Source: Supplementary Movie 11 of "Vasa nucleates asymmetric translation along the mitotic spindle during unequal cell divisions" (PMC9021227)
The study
The authors film live sea urchin (Strongylocentrotus purpuratus) embryos and manipulate where the RNA helicase Vasa sits in the cell, to test its role in local translation, cell division and cell fate.

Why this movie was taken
It is the experimental embryo of an optogenetic test; a separate movie shows the control, whose Vasa lacks the LOV domain. Embryos were injected with mRNAs for Vasa-mCherry-LOV (magenta), Lifeact-ePDZ (no colour; binds actin) and GFP-β-catenin (green, a marker of animal-vegetal polarity). Blue light (488 nm, about 0.5 s, at the 8-16-cell stage) makes LOV bind ePDZ, a design meant to draw Vasa to actin. The movie opens with a title card, then a single panel after activation, from the 16-cell stage to morula. Each image is a maximum projection of about 50 planes 1 µm apart, taken every 15 min. Embryos were lightly squashed to hold them still. A small printed clock appears to end near 4 h 30 min. No scale is stated for the movie.

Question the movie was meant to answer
Where is β-catenin as the embryo develops after light activation of Vasa-mCherry-LOV?

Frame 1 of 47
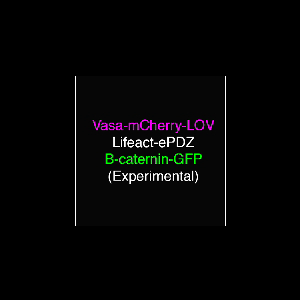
The 16-cell sea urchin embryo is already patterned along its animal-vegetal axis, with eight mesomeres at the animal side, four large macromeres below and four small micromeres at the vegetal pole. In normal embryos, β-catenin made everywhere is destroyed in animal cells but stabilized vegetally, where Dishevelled is active. It enters the nuclei of micromeres and then macromere descendants, and with TCF turns on endomesoderm genes; a separate pool joins cadherin at cell-cell contacts. GFP-β-catenin should therefore report both vegetal identity and adhesion. Vasa, an RNA helicase linked to translation, is known to associate with mitotic spindles and become enriched in micromeres.

Here, blue light should expose the LOV domain's binding peptide so that ePDZ captures Vasa on Lifeact-bound actin, probably mostly at the cell cortex. The experiment asks whether misplacing Vasa changes where β-catenin accumulates. LOV relaxes in the dark, so a brief pulse may act only transiently, although imaging GFP with blue light could reactivate it.

No embryo is visible yet: this card only names the three constructs and identifies the experimental embryo. It therefore says nothing about whether Vasa has reached actin or where β-catenin lies; the cells' starting state must come from the next frames.

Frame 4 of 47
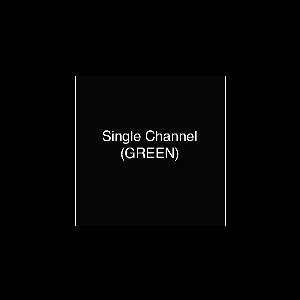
The embryo is still out of view, so no cell has yet shown a division or a change in β-catenin. A second card announces that the coming images carry one channel, that of GFP-β-catenin. They can therefore report where cells keep β-catenin, but not whether Vasa-mCherry-LOV has actually been captured on actin; that link will have to be inferred from the design while this channel is shown alone.

The useful reading will be how each cell divides its β-catenin among nucleus, cytoplasm and cell contacts. If vegetal stabilization is intact, signal should build up in the nuclei of micromere and macromere descendants and fade in animal cells. If mislocalized Vasa disturbs that patterning, the gradient might weaken, spread or shift. Because the planes are projected together, signal at a contact above a nucleus could pass for nuclear β-catenin.

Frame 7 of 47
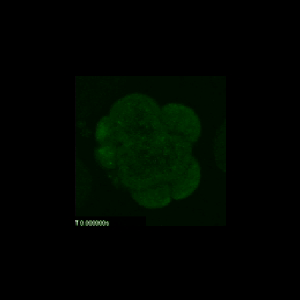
The embryo enters view early in cleavage with its animal-vegetal asymmetry already built into cell size. Two small cells bulge together from one side of the much larger blastomeres; they are probably micromeres, which would make that side the vegetal pole and the rounded cells opposite it mesomeres.

GFP-β-catenin is faint and spread through the cytoplasm of every cell, as expected if the injected mRNA is still being translated and degradation has not yet cleared the protein from animal cells. The two small cells are modestly brighter, most strongly in a broad patch within each. That could be the first vegetal stabilization, with some protein entering the nucleus, but no nuclear outline is sharp enough to prove it, and less light lost in small cells at the embryo's edge could contribute. Contacts carry no clear enrichment, so a junctional pool is not yet evident. This clock-zero state is the baseline; it does not yet show any effect of moving Vasa.

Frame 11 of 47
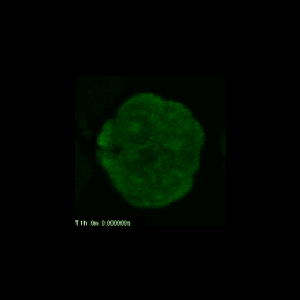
The embryo passes through another cleavage and raises its β-catenin level, and its vegetal bias, though still present, becomes less exclusive. The two probable micromeres brighten first: by 30 min each holds a compact central patch, which fits nuclear entry better than the diffuse signal at clock zero. By 45 min the larger blastomeres have divided, giving more and smaller lobes along the animal side. At 1 h the cells press together and smooth the embryo's outline, as blastomeres commonly do when they relax after mitosis. One micromere has become a small, dim outer lobe beside a brighter inner one. This probably is the unequal division that, in normal embryos, makes a small and a large micromere (PMC6706577).

Soft round patches then appear inside several larger cells, including some far from the micromeres. They are probably nuclei re-formed after division and taking up GFP-β-catenin. The cytoplasm brightens too, so continuing translation of the injected mRNA may be outpacing degradation. Nuclear signal in presumptive animal cells need not mean weakened polarity: the control embryo, whose Vasa lacks LOV, also has nuclear β-catenin in most of its visible cells at 1 h, though it is already stronger vegetally there.

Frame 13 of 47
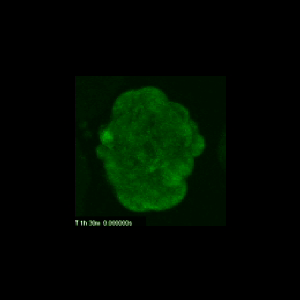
The larger blastomeres probably enter another cleavage round together, while one vegetal micromere keeps its β-catenin concentrated. Through 1 h 15 min the cells stay pressed together; by 1 h 30 min they round up, deep clefts return, and a small lobe bulges opposite the micromeres. Such rounding usually reflects mitotic tension at the cortex. Many of the soft nuclear patches seen at 1 h have become diffuse, as expected if nuclear envelopes broke down and released their β-catenin, so this loss need not mean degradation.

The brightest micromere keeps a compact patch, fitting both vegetal stabilization and the slower micromere cycle known from normal embryos. Beside it, the small outer lobe of the other micromere separates and rounds up as a dim cell much smaller than that micromere was at 45 min. Unequal division therefore fits better than one whole micromere dimming, and the small daughter holds little β-catenin. Larger cells also brighten, including a broad region away from the micromeres, but background rises too and rounded cells overlap in projection, so β-catenin spread beyond vegetal cells remains unproven.

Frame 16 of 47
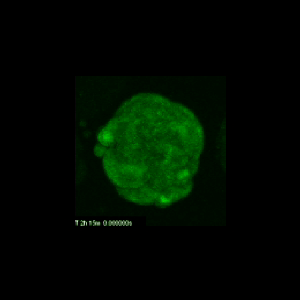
The embryo completes a cleavage and its cells again load β-catenin into re-formed nuclei, then many lose it within about 15 minutes. By 1 h 45 min the rounded blastomeres have given way to smaller cells with compact patches; by 2 h these are larger and clearer, notably in a central cell and in cells along the flank. Most are gone at 2 h 15 min while the cytoplasm stays bright. This repeats the earlier loss and return, so nuclear envelope breakdown before another mitosis explains it better than degradation, although the deep clefts of mitotic rounding have not yet returned. The control embryo likewise empties its nuclei at each division.

Two cells well away from the micromeres keep bright patches, one in a small cell at the embryo's edge. They may simply be later in their cycle, or they may stabilize β-catenin outside the vegetal pole, as weakened polarity would predict. The brighter micromere retains its patch; the small outer cell beside it stays dim. Apart from the micromeres, the vegetal half holds no more β-catenin than the animal half at 2 h, whereas in the control it already holds nearly twice as much. One embryo of each kind cannot show that moving Vasa made the difference.

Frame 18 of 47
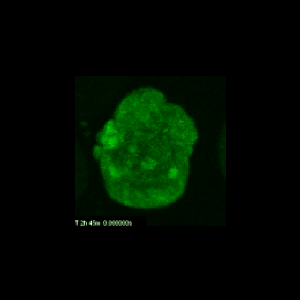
The embryo rounds up for another division and then begins re-forming nuclei, with the strongest β-catenin again beside the probable micromeres. Deep clefts return at 2 h 30 min, supporting the earlier view that nuclei emptied because cells entered mitosis. By 2 h 45 min, patches reappear in a central cell and in a flank cell near the micromeres, while the lobes farther along the embryo show only diffuse cytoplasmic signal. They may still be in mitosis, or be keeping less β-catenin in their nuclei.

The bright micromere's single patch becomes a larger, multi-lobed bright group. It has probably divided, or neighbouring macromere descendants have also loaded β-catenin; overlap in projection prevents tracing the lineage. Its outer neighbour stays dim.

One patch on the far flank persists throughout, so that cell probably cycles later or more slowly, whereas the edge cell's patch fades. The vegetal bias now lies almost entirely in the micromere group: the rest of the embryo is about equally bright in its vegetal and animal halves. The control by this time has formed a clear gradient, its vegetal half about twice as bright and its animal nuclei fading.

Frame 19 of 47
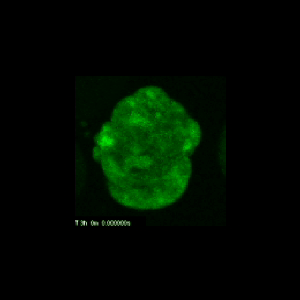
The embryo's cells are now out of step, with one half re-forming nuclei while the other probably heads into mitosis. The lobes that held only diffuse β-catenin at 2 h 45 min now contain several compact or irregular patches, including two in a bulge on the side opposite the micromeres. Their earlier lack of signal is therefore better explained by mitosis than by lasting exclusion of β-catenin from their nuclei.

In the other half, the long-lived far-flank patch dissolves into diffuse signal, and the central patch becomes broader and dimmer. Nuclear envelope breakdown fits this, and would make the far-flank cell a late divider rather than a permanently marked cell, though clearance of β-catenin remains possible. The flank patch near the micromeres only stretches into a fainter band, so that nucleus may have moved or overlapped others rather than broken down.

The probable micromere group stays brightest, its signal now concentrated in one strong patch with a weaker one beside it. Beyond that group, nuclear-like β-catenin shows no vegetal preference, unlike in the control at the same time; this single embryo does not reveal the cause.

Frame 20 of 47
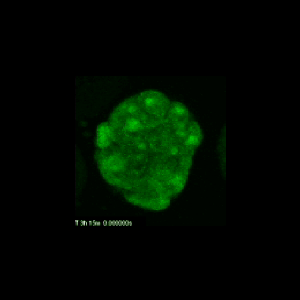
The two halves of the embryo stay out of step. In the half that re-formed nuclei first, β-catenin gathers into sharper, rounder patches, one in most of the visible lobes, as expected if nuclei expand and import it through interphase. Several sit in the bulge opposite the micromeres and the lobe beside it, so presumptive animal cells probably carry nuclear β-catenin too. Much of the other half stays diffuse while a deep cleft sets off a lobe at its far end, supporting the mitosis predicted at 3 h. Its flank cell beside the micromeres differs, showing a large, soft, round patch, probably a swollen nucleus still in interphase. Small patches near the embryo's centre suggest some cells there are re-forming nuclei.

The probable micromere group loses its intense patch and becomes evenly bright, while its dim neighbour can no longer be told apart. Envelope breakdown in dividing micromere descendants would explain this, but embryo movement could also have changed the overlap. For now, the vegetal cells no longer clearly exceed the brightest nuclei elsewhere; whether that lasts will separate cell-cycle release from true loss of polarity.

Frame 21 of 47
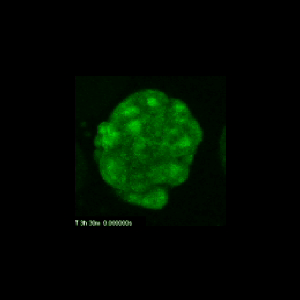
The probable micromere group regains uneven β-catenin and now looks like several small lobes, which fits descendants finishing a division and starting to re-form nuclei. Its even signal at 3 h 15 min was therefore more likely a mitotic phase than lasting loss of vegetal stabilization, though the patches are still irregular. Dimmer small lobes reappear at the group's outer edge, perhaps including the earlier dim neighbour.

The half ahead in the cycle keeps compact nuclear patches in several lobes, so those cells probably remain in interphase. In the bulge opposite the micromeres, the strongest patch becomes weaker and less compact, as if that cell is nearing mitosis or has shifted in the projection. In the lagging half, the broad patch in the flank cell beside the micromeres loses its outline, fitting late entry into mitosis. The cleft around the end lobe deepens, supporting continued mitotic rounding there.

The small central patches give way to broader, dimmer signal, so my reading of them as re-forming nuclei is less secure. Nuclear-like β-catenin is still not confined to the vegetal side.

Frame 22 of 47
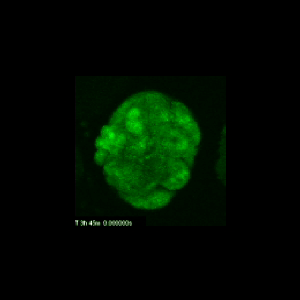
The probable micromere descendants resolve into several distinct small lobes, and one regains a compact β-catenin patch. This strengthens the reading that they divided at about 3 h 15 min and are now rebuilding nuclei. A separate dimmer lobe at the group's edge is clearer too, probably the earlier dim neighbour or its descendant, so β-catenin still differs among these small cells.

In the half ahead in the cycle, two neighbouring cells near the micromeres gain larger, brighter patches that now touch in projection, as if still importing β-catenin. A lobe farther along loses its sharp patch, so that cell has probably entered mitosis. In the lagging half, the end lobe flattens and its cleft becomes shallower, fitting relaxation after mitosis, and the lobe beside it shows irregular bright patches that may be re-forming nuclei.

The micromere group again holds the strongest signal, which argues against its having lost stabilization for good. Beyond that group there is still no vegetal gradient. The clearest broad difference runs across the axis, with the half ahead in the cycle about 30% brighter than the lagging half. Fine specks near the centre might be contact-associated β-catenin, but are too faint to establish it.

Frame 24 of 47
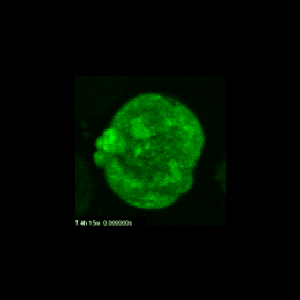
The embryo is compacting into a morula-like ball as its cells get smaller, and the probable micromere descendants still carry the most β-catenin. The deep clefts between the larger lobes have shallowed by 4 h 15 min, as expected if most cells have left mitosis and pressed together.

In the lagging half, the lobe with irregular patches gathers them into one round patch at 4 h, which supports my reading of nuclear re-formation. By 4 h 15 min an elongated band lies on its inner side instead, so that cell may have entered mitosis or moved under its neighbours. New diffuse patches along the flank suggest other nuclei loading there.

The micromere group shows separate compact patches at 4 h, then one large, broadly bright cell flanked by dimmer small ones. This could be nuclear release or overlap. The paired nuclei nearby broaden and dim. The vegetal bias stays confined to the micromere group and the patches beside it, while the rest of the embryo keeps similar β-catenin in its vegetal and animal halves; streaks in the end lobe may be motion, not contact-associated protein.

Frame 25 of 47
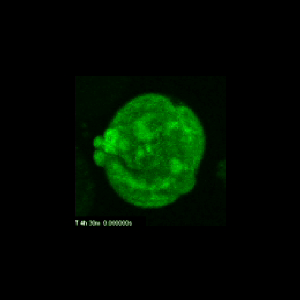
By 4 h 30 min the morula-stage embryo still carries its strongest β-catenin in the probable micromere descendants, but smaller nuclear-like patches persist across much of the rest. The vegetal group resolves into two dim outer cells of similar size and a brighter, two-lobed inner body, probably two adjoining cells or one dividing. The outer pair could be small micromeres, which normally arise at the vegetal pole when micromeres divide unequally, with large micromeres inside, but this movie does not trace that lineage.

In the lagging half, the elongated band gathers into a compact patch, so nuclear re-formation or movement now seems likelier than the mitotic entry I suggested. Flank patches on the side opposite the micromeres sharpen modestly, fitting nuclear import, while a new notch there suggests one cell rounding.

Polarity is therefore kept in the micromere group but not across the embryo: the remaining vegetal and animal halves are about equally bright. The control at this time is two to three times brighter vegetally, having cleared β-catenin from its animal half. The contrast fits a weakened vegetal gradient after light activation, but with one embryo of each, unequal health, mounting or expression could contribute.

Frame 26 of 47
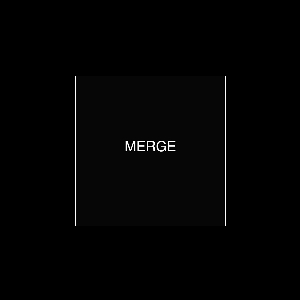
The embryo is out of view, so no cell has changed; the 4 h 30 min state, with vegetal bias and widespread nuclear-like β-catenin, stands as the end of the β-catenin-only sequence. This card announces a merged view, which should add Vasa-mCherry-LOV to GFP-β-catenin, probably in the same embryo replayed from the start.

That would supply the missing link. If Vasa is held on actin, it should outline cell edges and contacts; if it stays free, it should mark spindles and become enriched in micromeres, as known from normal embryos. Vasa on spindles while β-catenin is diffuse would also test my mitotic readings, and its enrichment in the small cells would support calling them micromeres. Lifeact carries no colour, so capture on actin can only be inferred from Vasa's position, and projection may make cortical Vasa look cytoplasmic.

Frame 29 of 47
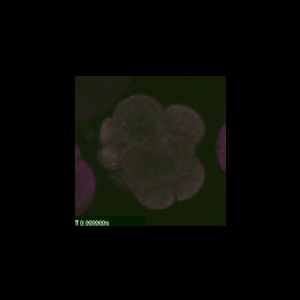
The same 16-cell embryo returns to clock zero, and its Vasa-mCherry-LOV is faint and mostly spread through the cytoplasm of every cell, with a slight excess along several outer surfaces and along thin lines between blastomeres. That is where actin-rich cortex lies, so some Vasa may already be captured on actin. The enrichment is weak, however, and projecting curved cell edges can produce a similar rim.

No blastomere shows Vasa on a spindle. The two probable micromeres carry only about a tenth more Vasa than the larger cells, with one showing a rim around a centre relatively richer in β-catenin. Normal embryos concentrate Vasa in micromeres, and the control's micromeres already hold about half again as much as its other cells, so this weak bias fits mislocalization. The reporter may still be accumulating from its mRNA, however. Isolated bright specks could be aggregates. Two neighbouring embryos are brighter in Vasa at this moment, so injected dose or timing probably varies between embryos.

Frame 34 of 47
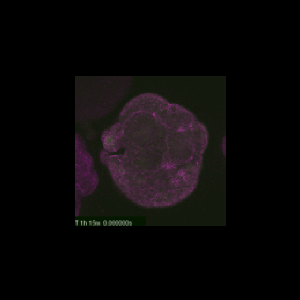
The embryo increasingly holds Vasa-mCherry-LOV at cell surfaces and contacts, as expected if LOV-ePDZ binding tethers it to Lifeact-decorated actin. Vasa first forms short bright strands between large blastomeres at 15-30 min; by 1 h 15 min it traces many boundaries and gathers in branched tufts where cells meet. The control forms scattered Vasa clumps too, but has a weaker rim, so the continuous boundary lines are better evidence of tethering than the tufts. Overall signal also rises, so continued translation probably contributes.

Capture looks incomplete. At 30 min two large cells hold faint central Vasa clouds, where the control shows strong clouds in most of its visible large cells, and by 45 min the embryo has divided, so some Vasa may still reach spindles. The probable micromeres fail to concentrate Vasa: they fall to the same level as the other cells by 1 h 15 min, while the control's hold about 1.7 times as much. The brighter one keeps central β-catenin inside a Vasa-rich rim. A gap opens beside its neighbour, now a small outer lobe next to a larger inner one, which fits unequal micromere division. Vasa's redistribution therefore has not abolished β-catenin in the micromeres.

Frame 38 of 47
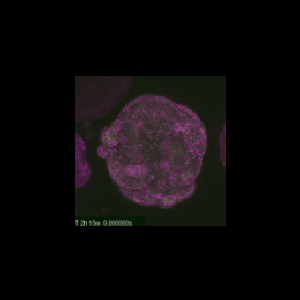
The embryo appears to cycle Vasa between the cell surface and the cell interior as its cells divide. When cells round up at 1 h 30 min, the tufts at contacts break up and a round Vasa cloud appears inside a large central cell. Clumps return at contacts by 1 h 45 min to 2 h, so actin-rich contacts explain the tufts better than spindle asters, although the control develops clumps by then too. In the control, Vasa clouds appear in most visible cells together at 1 h 15 min and again at 2 h 15 min; here they are few and scattered, as expected if tethering leaves less Vasa for spindles or cells divide out of step.

At 2 h, β-catenin fills nuclei that look relatively poor in Vasa. By 2 h 15 min, most of those patches are gone and a strong Vasa cloud fills one cell nearer the vegetal side. This supports mitosis and suggests some Vasa still associates with spindles, although no spindle shape is resolved. Two cells away from the micromeres keep β-catenin patches beside or within Vasa-rich zones, so they probably lag.

The brighter micromere keeps its β-catenin, but from 2 h a dimmer Vasa-bearing lobe lies at its outer edge. It may have divided unequally, later than its neighbour. Vasa also brightens throughout, probably through continued translation.

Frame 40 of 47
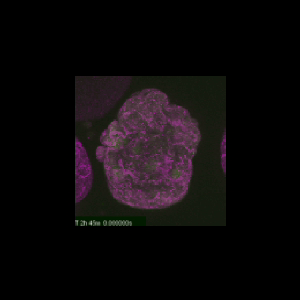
The embryo completes another round of division in one half, and Vasa leaves the cell interior for contacts as β-catenin returns to nuclei. The Vasa cloud near the vegetal side is gone by 2 h 30 min, and by 2 h 45 min soft β-catenin patches and branched Vasa strands occupy that region. That order fits exit from mitosis, with Vasa released from a spindle region, though no spindle was resolved. Recapture on contact actin could make the strands, but similar clumps form in the control without LOV, so they do not prove tethering.

The opposite lobes round up at 2 h 30 min with mostly diffuse Vasa, then subdivide into smaller bulges with finer Vasa-rich borders. The far-flank cell meanwhile keeps β-catenin in a Vasa-poor patch surrounded by Vasa, as expected for a nucleus still in interphase.

Near the micromeres, an extra lobe and a curved Vasa band appear, probably marking new contacts, while β-catenin lies beside the band. The outer neighbour carries Vasa but little β-catenin, so the amount of Vasa in a cell does not by itself predict β-catenin there.

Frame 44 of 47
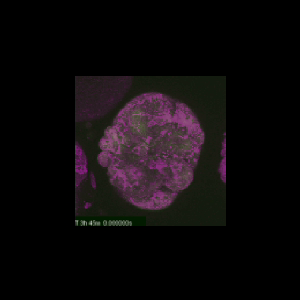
The embryo's two halves move Vasa in opposite phase, matching their division timing. In the half ahead, Vasa lines contacts around β-catenin-bearing nuclei by 3 h 15 min, as expected if actin tethering is most evident in interphase. By 3 h 45 min several of those nuclear patches have faded and Vasa is broader and stronger in the neighbouring lobes, probably as cells approach mitosis, though two cells nearer the micromeres keep β-catenin.

In the lagging half, Vasa spreads through rounded lobes as the cleft deepens at 3 h 30 min. The flank cell beside the micromeres gives the clearest sequence: at 3 h 15 min a large β-catenin patch fills a Vasa-poor zone edged by Vasa, probably its nucleus; at 3 h 30 min a Vasa cloud occupies that place; and at 3 h 45 min the cloud has broken into clumps as the end lobe flattens. This fits nuclear envelope breakdown with Vasa entering the spindle region, then its release, without a resolved spindle.

The micromere group gains Vasa-bordered lobes while retaining β-catenin, supporting division. Its dim neighbour, which I had lost at 3 h 15 min, probably persisted as a flattened Vasa-bearing lobe and now bulges out again.

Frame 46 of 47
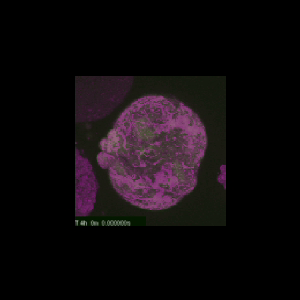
The embryo compacts toward a morula while its cells continue to exchange Vasa between interior and contacts, out of step. In the half ahead, Vasa spreads into a broad, fairly even signal through the lobes opposite the micromeres, which fits approaching mitosis, while the paired β-catenin patches nearer the micromeres blur. In the lagging half the clefts close. The flank cell beside the micromeres, earlier filled by a Vasa cloud, now shows a soft β-catenin patch in a Vasa-poor zone, probably a re-formed nucleus. In the far-flank lobe, the round β-catenin patch stretches into a band beside a large Vasa mass, but Vasa does not fill the band. Movement or overlap therefore seems likelier than mitotic entry there.

The inner micromere lobe becomes rich in both proteins, while its outer neighbour holds mainly Vasa. Vegetal β-catenin thus persists despite partial Vasa tethering. Thin Vasa strands in the centre probably mark contacts, though straight streaks may be motion.

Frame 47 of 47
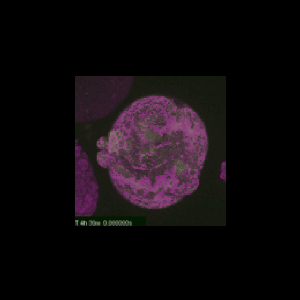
By 4 h 30 min the embryo has tethered Vasa only partly, and β-catenin remains strongest in the probable micromere descendants without being confined to them. In the far-flank lobe, the β-catenin band rounds into a compact patch in a Vasa-poor zone beside a large Vasa mass. This fits a nucleus re-forming or moving back into view, and again counts against mitotic entry.

Opposite the micromeres, a notch deepens beside a lobe filled with even Vasa, probably a cell rounding for mitosis. Vasa strands in the centre lengthen and persist, so contacts now explain them better than motion, though no strand's actin is visible.

At the vegetal pole, two outer lobes stand clear, carrying Vasa but little β-catenin, while the inner body is rich in both. They could be small micromeres, but lineage was not traced. As a group the micromere region carries no more Vasa than the rest of the embryo, whereas the control's is still about 30% richer; loss of this enrichment is clearer evidence of displaced Vasa than the strands. Vasa has risen about threefold since clock zero and now matches or exceeds the nearest neighbour, so weak expression does not explain the pattern. High β-catenin survives in the micromere group, but the wider vegetal gradient seen in the control is missing here.

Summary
Sea urchin embryos normally pattern the animal-vegetal axis by stabilizing β-catenin in vegetal cells and clearing it from animal cells; nuclear β-catenin then activates endomesoderm genes. Here, light should tether Vasa to Lifeact-bound actin. At clock zero, GFP-β-catenin was diffuse and higher only in two probable micromeres. By 30 min these held compact, nuclear-like patches, and by 1 h to 1 h 15 min one had apparently divided unequally. By 1-2 h, similar patches formed in larger cells, including some far from the micromeres, then mostly dispersed by 2 h 15 min. This loss and return around division probably reflects nuclear breakdown and re-formation. From about 3 h, the embryo's two halves were clearly out of step. Vasa traced surfaces and contacts by 1 h 15 min and lost its slight micromere enrichment, but clouds still filled some cells around division, so tethering looked partial. By 4 h 30 min, a compact morula-like embryo kept its strongest β-catenin in the probable micromere region, amid patches spread over both halves.

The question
After activation, β-catenin occupies cytoplasm and nuclear-like patches across the whole embryo and is concentrated only in the micromere group. Frame 7 shows the starting bias, frame 11 the first patches in larger cells, and frames 16 and 22 distant patches alongside the bright micromeres, which no longer stand out in frame 20 but do again in frames 22-25. Outside that group, the vegetal and animal halves stay about equally bright throughout. The control embryo also has widespread nuclear β-catenin at first, but builds a vegetal gradient: its vegetal half, micromeres aside, is nearly twice as bright by 2 h and two to three times by 4 h 30 min, as animal nuclei fade. β-catenin overexpression alone therefore does not readily explain the missing gradient. The pair fits weakened vegetal accumulation and animal clearance when Vasa is displaced, with micromere β-catenin spared. It is one embryo of each, projection blurs nuclei and contacts, and dose, squashing or poor health could contribute.

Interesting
First, Vasa alternates between contacts and the cell interior as cells divide (frames 34-44). The control does something similar, with clouds in most visible cells together at 30 min, 1 h 15 min and 2 h 15 min, and also forms clumps without LOV. The better signs of tethering are the early continuous cell outlines and the loss of micromere enrichment (about equal to other cells by frame 34, against about 1.7 times in the control). LOV-ePDZ pairs part in the dark with a half-life near 50 s (PMC7811173), so imaging every 15 min may capture Vasa only in pulses. Frequent single-plane imaging with tubulin, plus non-binding ePDZ, would test this.

Second, the halves divide out of step from about 3 h (frames 19-22), whereas the control divides nearly together through 2 h 15 min, and already at 1 h 30 min this embryo was rounding while the control had rebuilt its nuclei. In sea urchin embryos, losing Vasa lowers translation and stalls the cell cycle (reported in PMC12925329), so uneven displacement could slow some cells; squashing, light damage or uneven mRNA are alternatives. Local activation with labelled histone in matched, unsquashed controls would help.

Third, outer vegetal lobes carry Vasa but little β-catenin beside an inner body rich in both (frame 47). One traces back to a small lobe that appeared by 1 h 15 min, fitting a small micromere. In another sea urchin, small micromeres do hold nuclear β-catenin (PMC11661853), so their dimness here could reflect small volume, less inherited reporter or altered stabilization. Lineage tracing and endogenous β-catenin staining would resolve it.

